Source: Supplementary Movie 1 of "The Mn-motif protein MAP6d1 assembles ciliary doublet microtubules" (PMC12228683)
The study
The authors use purified proteins, cryo-electron tomography and cultured mouse hippocampal neurons to ask how MAP6d1, which contains microtubule lumen-targeting Mn-motifs, affects microtubules and primary cilia.

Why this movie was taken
It is part of the cell-free assay of microtubule dynamics. Short, stabilised GMPCPP seeds (50% ATTO-565-labelled, 50% biotinylated tubulin) are fixed to the glass of a flow chamber, and 12 µM bovine brain tubulin with GTP (15% ATTO-565-labelled) is added at 35 °C. TIRF microscopy, 561 nm excitation, shown in greyscale; seeds carry a higher fraction of labelled tubulin than the added tubulin. Three panels, left to right: Control (tubulin alone), 50 nM MAP6d1 (mouse sequence), and 50 nM Delta2-35 (MAP6d1 lacking N-terminal residues 2-35). MAP6d1 itself is not labelled. The green asterisk in the MAP6d1 panel is an annotation added by the authors. Images were acquired every 2 s; the printed clock (min:s) runs from 00:00 to 26:16. Scale bar 2 µm.

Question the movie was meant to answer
How do the ends of microtubules behave over time in each of the three conditions?

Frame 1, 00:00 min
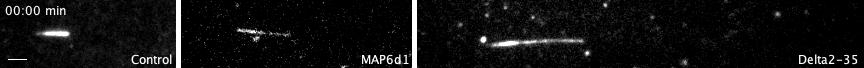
Each panel holds a single microtubule nucleated from a GMPCPP seed, whose barely hydrolysable nucleotide keeps the tubulin lattice stable. GTP-tubulin from solution adds to both seed ends, usually faster at the plus end. Hydrolysis after incorporation leaves a GDP lattice that is stable only while a GTP-rich cap protects the tip. Losing the cap triggers catastrophe and rapid shortening, which ends at the seed or in rescue. Unlabelled MAP6d1 can be read only through changes in tip growth, pausing, shrinkage and rescue. Delta2-35 tests whether those changes need the N-terminal residues 2-35.

The three microtubules start in different states. The control is mostly bright, densely labelled seed, about 2.5 µm long, with a faint extension of about 1 µm at one end only. With MAP6d1, a brighter segment continues into a dimmer, patchy stretch, together about 5-6 µm, so GTP-tubulin has probably already polymerised there. With Delta2-35, a bright seed-like segment carries a dimmer extension of roughly 7 µm on one side, probably the plus end. Assembly was therefore under way before clock zero, and these starting lengths cannot be compared as growth rates. The isolated spots on the glass are probably adsorbed tubulin; one frame says nothing yet about dynamics.

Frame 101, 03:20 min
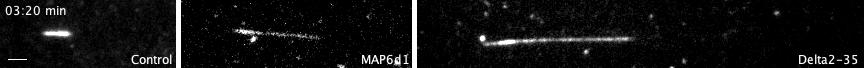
The control microtubule shows dynamic instability, while both MAP6d1-family microtubules keep growing. The control's roughly 1 µm extension at one seed end lasts past 01:04 and is gone by 01:40. The opposite end meanwhile grows about 1 µm by 02:16 and is back at the seed by 02:48. Each loss fits catastrophe: the GTP cap is probably outrun by hydrolysis, the exposed GDP lattice peels away, and the GMPCPP seed halts depolymerisation.

With MAP6d1, the long end adds about 3 µm, roughly 1 µm/min, without visible shrinkage. With Delta2-35, it adds about 5-6 µm, at roughly 2 µm/min until 02:16 and then under 1 µm/min, so growth has slowed without catastrophe. Its other end creeps out by only about half a micrometre, supporting the long end as plus. Continued growth here therefore does not require residues 2-35, but one microtubule per condition over three minutes cannot establish that either protein suppresses catastrophe.

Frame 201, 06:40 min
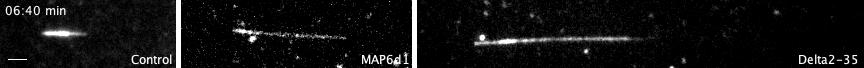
The control tries growth twice at the same seed end, and only the second attempt lasts. The end extends by roughly 0.7-1 µm from just after 03:00 to 03:48, then collapses to the seed by 03:52, a third catastrophe fitting early loss of a small GTP cap. New growth starts within about half a minute, reaches about 1 µm by 05:30 and nearly 2 µm by 06:40. The seed therefore templates assembly again almost at once; what limits the control is the short life of its extensions rather than a long nucleation lag. Its other end carries only a stub of about 0.3 µm, lost by 05:00.

The MAP6d1 microtubule adds another 2.5-3 µm at about 0.8 µm/min, with no visible pause or shrinkage. Over these minutes the protein is therefore not speeding elongation beyond the control's; the contrast so far is uninterrupted growth.

The Delta2-35 long end gains nearly 2 µm by 05:36, and its slower end about 1.2 µm. From 05:40 the long tip dims without a sharp retreat. Having bent sideways at 05:36, this untethered tip is probably tilting out of the shallow TIRF field, so the dimming is not evidence of catastrophe.

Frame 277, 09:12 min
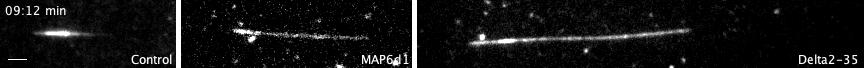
All three microtubules are now elongating, so for these two and a half minutes the control is no different in kind. Its re-nucleated end adds about 2.5 µm, roughly 1 µm/min, and its other end nearly 1 µm, without a visible collapse. That asymmetry suggests the faster end is plus. GTP-tubulin addition is probably keeping ahead of hydrolysis, preserving the caps that failed earlier. The MAP6d1 microtubule gains about 2 µm at 0.8-0.9 µm/min, so the protein still shows no acceleration of growth.

The Delta2-35 long end stays dim until 08:52, then by 08:56 appears sharply about 4 µm beyond where it was last sharp at 05:36. No microtubule polymerises that much in four seconds, whereas the same gain spread over the 3.3 min of dimness is about 1.2 µm/min, an ordinary growth rate. The tip therefore most likely kept growing above the TIRF field and swung back towards the glass. Its slower end abruptly loses about 0.4 µm at 06:52 and then regrows, for a net gain of about half a micrometre, probably a very short catastrophe and rescue.

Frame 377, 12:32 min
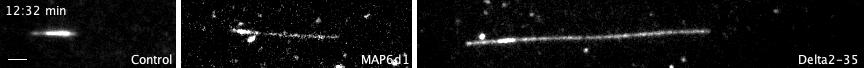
The MAP6d1 microtubule undergoes its first visible catastrophe, but is rescued on its own lattice. Its growth slows almost to a halt by 10:16. From about 10:48 the tip then loses nearly 5 µm, mostly by 11:12, at up to about 13 µm/min. Shrinkage stops about 7 µm from the seed, and growth resumes at about 1 µm/min. MAP6d1 therefore does not abolish catastrophe here. The stop lies just beyond a bright focus that built up to about twice the lattice signal after the tip first grew past. Bound MAP6d1, perhaps in the lumen, could have halted protofilament peeling there, but accumulated tubulin, a repair site or a glass contact could also permit rescue.

The control's long extension disappears between 09:12 and 09:28, shrinking at roughly 20 µm/min with no rescue before the stable GMPCPP seed. That end stays bare for about two minutes, then regrows about half a micrometre. Its other end creeps out throughout.

The Delta2-35 long tip retreats about 1.4 µm within some 8 s of 09:12, then grows steadily at about 1 µm/min. The tip stays sharp throughout, which favours a brief catastrophe and rescue over tilting out of the TIRF field. If so, rescue does not require residues 2-35.

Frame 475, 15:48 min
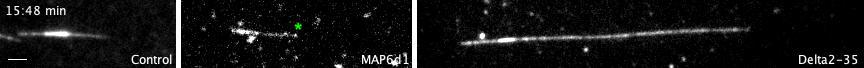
The MAP6d1 microtubule undergoes a second catastrophe, but this time shrinkage ends in a pause rather than regrowth. From about 13:00 its tip loses nearly 2 µm, hesitates for about ten seconds around 13:20 at the bright lattice focus near the earlier rescue, then loses about 2.5 µm more by 13:48. It then stays put through 15:48, about 4 µm from the seed, at the authors' asterisk and at a second bright focus that had marked this lattice since the tip first grew through. An exposed GDP lattice usually keeps peeling, so something probably holds this tip while also blocking net GTP-tubulin addition. MAP6d1 bridging protofilaments from the lumen would fit. Glass attachment or a lattice defect could also do this, and the first focus leaves a residue on the glass once its lattice is gone, which makes surface contact a real possibility.

The control lacks such an intermediate pause here: its faster end adds just over 3 µm at roughly 1 µm/min and its slower end over 1 µm, without collapse. A neighbouring microtubule's tip also advances into view.

The Delta2-35 long end gains about 4 µm, averaging 1.3 µm/min, without visible catastrophe or sustained pause. With no shrinkage in this interval, its ability to halt depolymerisation goes untested.

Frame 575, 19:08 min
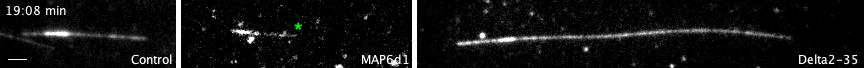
The MAP6d1 microtubule remains paused, its tip within about 0.3 µm of the asterisk, so neither net growth nor shrinkage has occurred for over five minutes since 13:48. In other in vitro work tubulin in the cap hydrolyses GTP at about 0.2 per second [PMC7018511], so an old cap without fresh tubulin should be long gone. More probably, MAP6d1 holds the protofilaments together while making the end a poor template for addition. Glass attachment could stop peeling but less readily explains why growth does not resume; a damaged tip remains possible.

The control's faster end adds about 4 µm, roughly 1.2 µm/min. It dims for moments between about 16:50 and 18:40 and returns each time, as expected of an untethered tip flicking out of the TIRF field. Its slower end loses about 0.6 µm between 18:36 and 18:40, then stops about 2.3 µm from the seed. Shrinkage can therefore halt partway without any MAP6d1, here for at least half a minute. A neighbouring microtubule also lengthens.

The Delta2-35 long end adds over 4 µm, slowing from about 2 to 1 µm/min as it curves, without pausing. Its slower end slips back about 0.3-0.4 µm at 15:56 and regrows. A pause lasting minutes is so far seen only with full-length MAP6d1, though still a single event.

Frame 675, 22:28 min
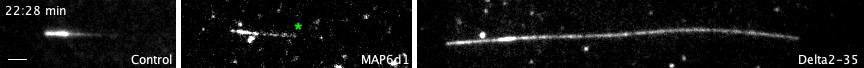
The control loses its slower end to catastrophe while its faster end keeps growing. The slower extension, about 2.4 µm long at 19:48, is gone to the seed by 19:56 and stays bare. In the same seconds the neighbouring microtubule shortens from its tip, losing about 1 µm every 4 s until it leaves view, so depolymerisation rather than drift explains its disappearance. Loss on two microtubules together is probably coincidence, though a brief local disturbance cannot be excluded. The faster end adds nearly 3 µm at about 0.8 µm/min until 22:20. Its outer part vanishes for one frame at 22:08 and returns at full length, and it fades again from 22:24. The 5 µm or so still faintly visible at 22:28 is therefore more likely a tip tilted out of the TIRF field than a shrunken microtubule.

The Delta2-35 long end adds about 3.7 µm at 1.2 µm/min, then from 22:12 shortens about 3 µm in 16 s, while its slower end gains about 1 µm. The tip stays sharp and recedes stepwise at about 11 µm/min, so this is catastrophe; it tests whether the mutant end can recover.

The MAP6d1 tip stays at the asterisk, now over eight and a half minutes after 13:48. Such persistence strengthens the case for a physically stabilised end, but still cannot separate MAP6d1 from glass attachment or a damaged tip.

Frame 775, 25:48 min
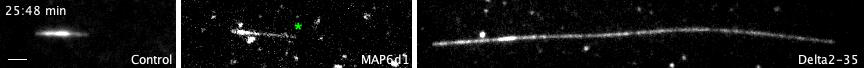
The control's faster end undergoes two catastrophes with a rescue between them. The tip swings back into the TIRF field at 22:32, still over 10 µm from the seed, then recedes to about 5 µm by 22:44. There shrinkage stops at a bright patch of its own lattice, and the tip creeps out by about half a micrometre before 23:16, near the ordinary growth rate. From about 23:24 it shrinks again, at about 14 µm/min, and reaches the seed by 23:48. Tubulin alone can thus rescue a shrinking end, but the reprieve lasts well under a minute. Regrowth restarts almost at once, at about 1 µm/min, and the slower end adds about 1 µm.

The Delta2-35 long end stops shrinking by about 22:32, then adds nearly 4 µm, averaging 1.1 µm/min, and its other end gains about 1.5 µm. Recovery at an ordinary growth rate, rather than a sudden reappearance, confirms rescue rather than drift, so rescue does not need residues 2-35.

The MAP6d1 tip remains at the asterisk, twelve minutes after 13:48, while tips elsewhere collapse and regrow. A pause of this length is thus seen only with full-length protein, consistent with residues 2-35 helping to lock the end, but on one microtubule.

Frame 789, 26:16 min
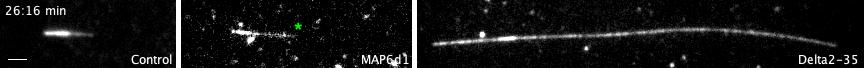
The control microtubule ends the movie by losing its slower end while its faster end keeps growing, so cap loss is local to a tip even though both tips share one tubulin pool. The roughly 1 µm slower-end extension is intact at 26:08 and gone to the seed by 26:12. Such abrupt loss, about 10 µm/min or more, fits catastrophe and peeling of GDP lattice down to stable GMPCPP. The faster end adds about 0.5 µm, near 1 µm/min.

The Delta2-35 long end gains about 0.3 µm without shrinking. The MAP6d1 tip is still at the asterisk, about twelve and a half minutes after 13:48, neither growing nor shrinking.

Over the movie, the control mostly shrinks back to its seed and rarely halts partway, Delta2-35 mostly grows and is rescued whenever it shrinks, and only full-length MAP6d1 holds a pause of many minutes. That fits lumenal stabilisation requiring residues 2-35, but lumenal binding is not visible here, and single microtubules cannot exclude surface attachment or a damaged tip.

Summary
Each microtubule grows from a stable GMPCPP seed. GTP-tubulin adds at the tips, hydrolysis leaves an unstable GDP lattice, and loss of the GTP cap triggers shrinkage. The control showed classic dynamic instability: its faster end grew at about 1 µm/min, and extensions were repeatedly lost to the seed (faster end by 02:36, 03:52, 09:28 and 23:48; slower end by 01:40, 19:56 and 26:12). Twice it halted partway instead: its slower end at 18:40, and its faster end about 5 µm from the seed at 22:44, with slight regrowth before the next catastrophe.

With MAP6d1, the long end grew at 0.8-1 µm/min until about 10:16. It then shrank by nearly 5 µm and was rescued on its own lattice by about 11:28. A second catastrophe stopped at 13:48, about 4 µm from the seed, and the tip stayed there until 26:16. MAP6d1 bound in the lumen could hold protofilaments together, but its binding is not visible. The related MAP6-N enters the lumen and promotes rescue in cell-free systems [PMC8131560].

With Delta2-35, the microtubule lengthened from about 10 to 43 µm. Its long end shrank by about 1.4 µm after 09:12 and 3 µm after 22:12, its slower end briefly at 06:52 and 15:56, and each time growth resumed. The dimming from 05:40 to 08:52 was a tip outside the TIRF field.

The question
The control's ends alternate growth with loss, usually to the seed (09:12-09:28, 23:24-23:48, 26:08-26:12). The MAP6d1 end grows no faster, still undergoes catastrophe, but stops shrinking partway: once with rescue (11:28), once with a pause of about twelve and a half minutes (13:48-26:16). Delta2-35 ends mostly grow, with rescue and no sustained pause. Partial halts and rescue occur in all three panels, so the long pause is what sets MAP6d1 apart.

The movie answers clearly how these three microtubules behaved, but only partly what each protein does. One microtubule per condition gives no reliable frequencies. Glass attachment or a damaged tip could mimic the pause, and a role for residues 2-35 is suggested rather than shown.

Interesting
1. The opposite end of the MAP6d1 microtubule hardly grew. The seed shifts by stage drift, and allowing for this the end gained no more than about 0.3 µm in 26 min, whereas the Delta2-35 slower end gained about 6 µm and the control's reached nearly 3 µm. Full-length MAP6d1 may restrain both ends. Confidence is low, from one noisy microtubule; polarity-marked seeds and kymographs of many microtubules would test it.

2. The MAP6d1 end was rescued just beyond one bright lattice focus, hesitated there at 13:20, and paused at another. Neither site had a visible spot on the glass before the lattice arrived. In the paper's other movie, tubulin collects in foci along the MAP6d1 seed but hardly along the control or Delta2-35 seed, so these foci may be tubulin recruited by MAP6d1. One left a residue on the glass, so surface contact is an alternative, and the control's brief stop was also at a bright patch. Confidence is low; two-colour imaging of labelled, active MAP6d1 with tubulin would test it.

3. Delta2-35 never collapsed to its seed, unlike the control, and all four of its shortenings were rescued. The mutant may retain rescue activity, separable from pausing. Confidence is low to moderate, given one microtubule. Catastrophe and rescue frequencies across concentrations, including Mn-motif mutants, would test it.

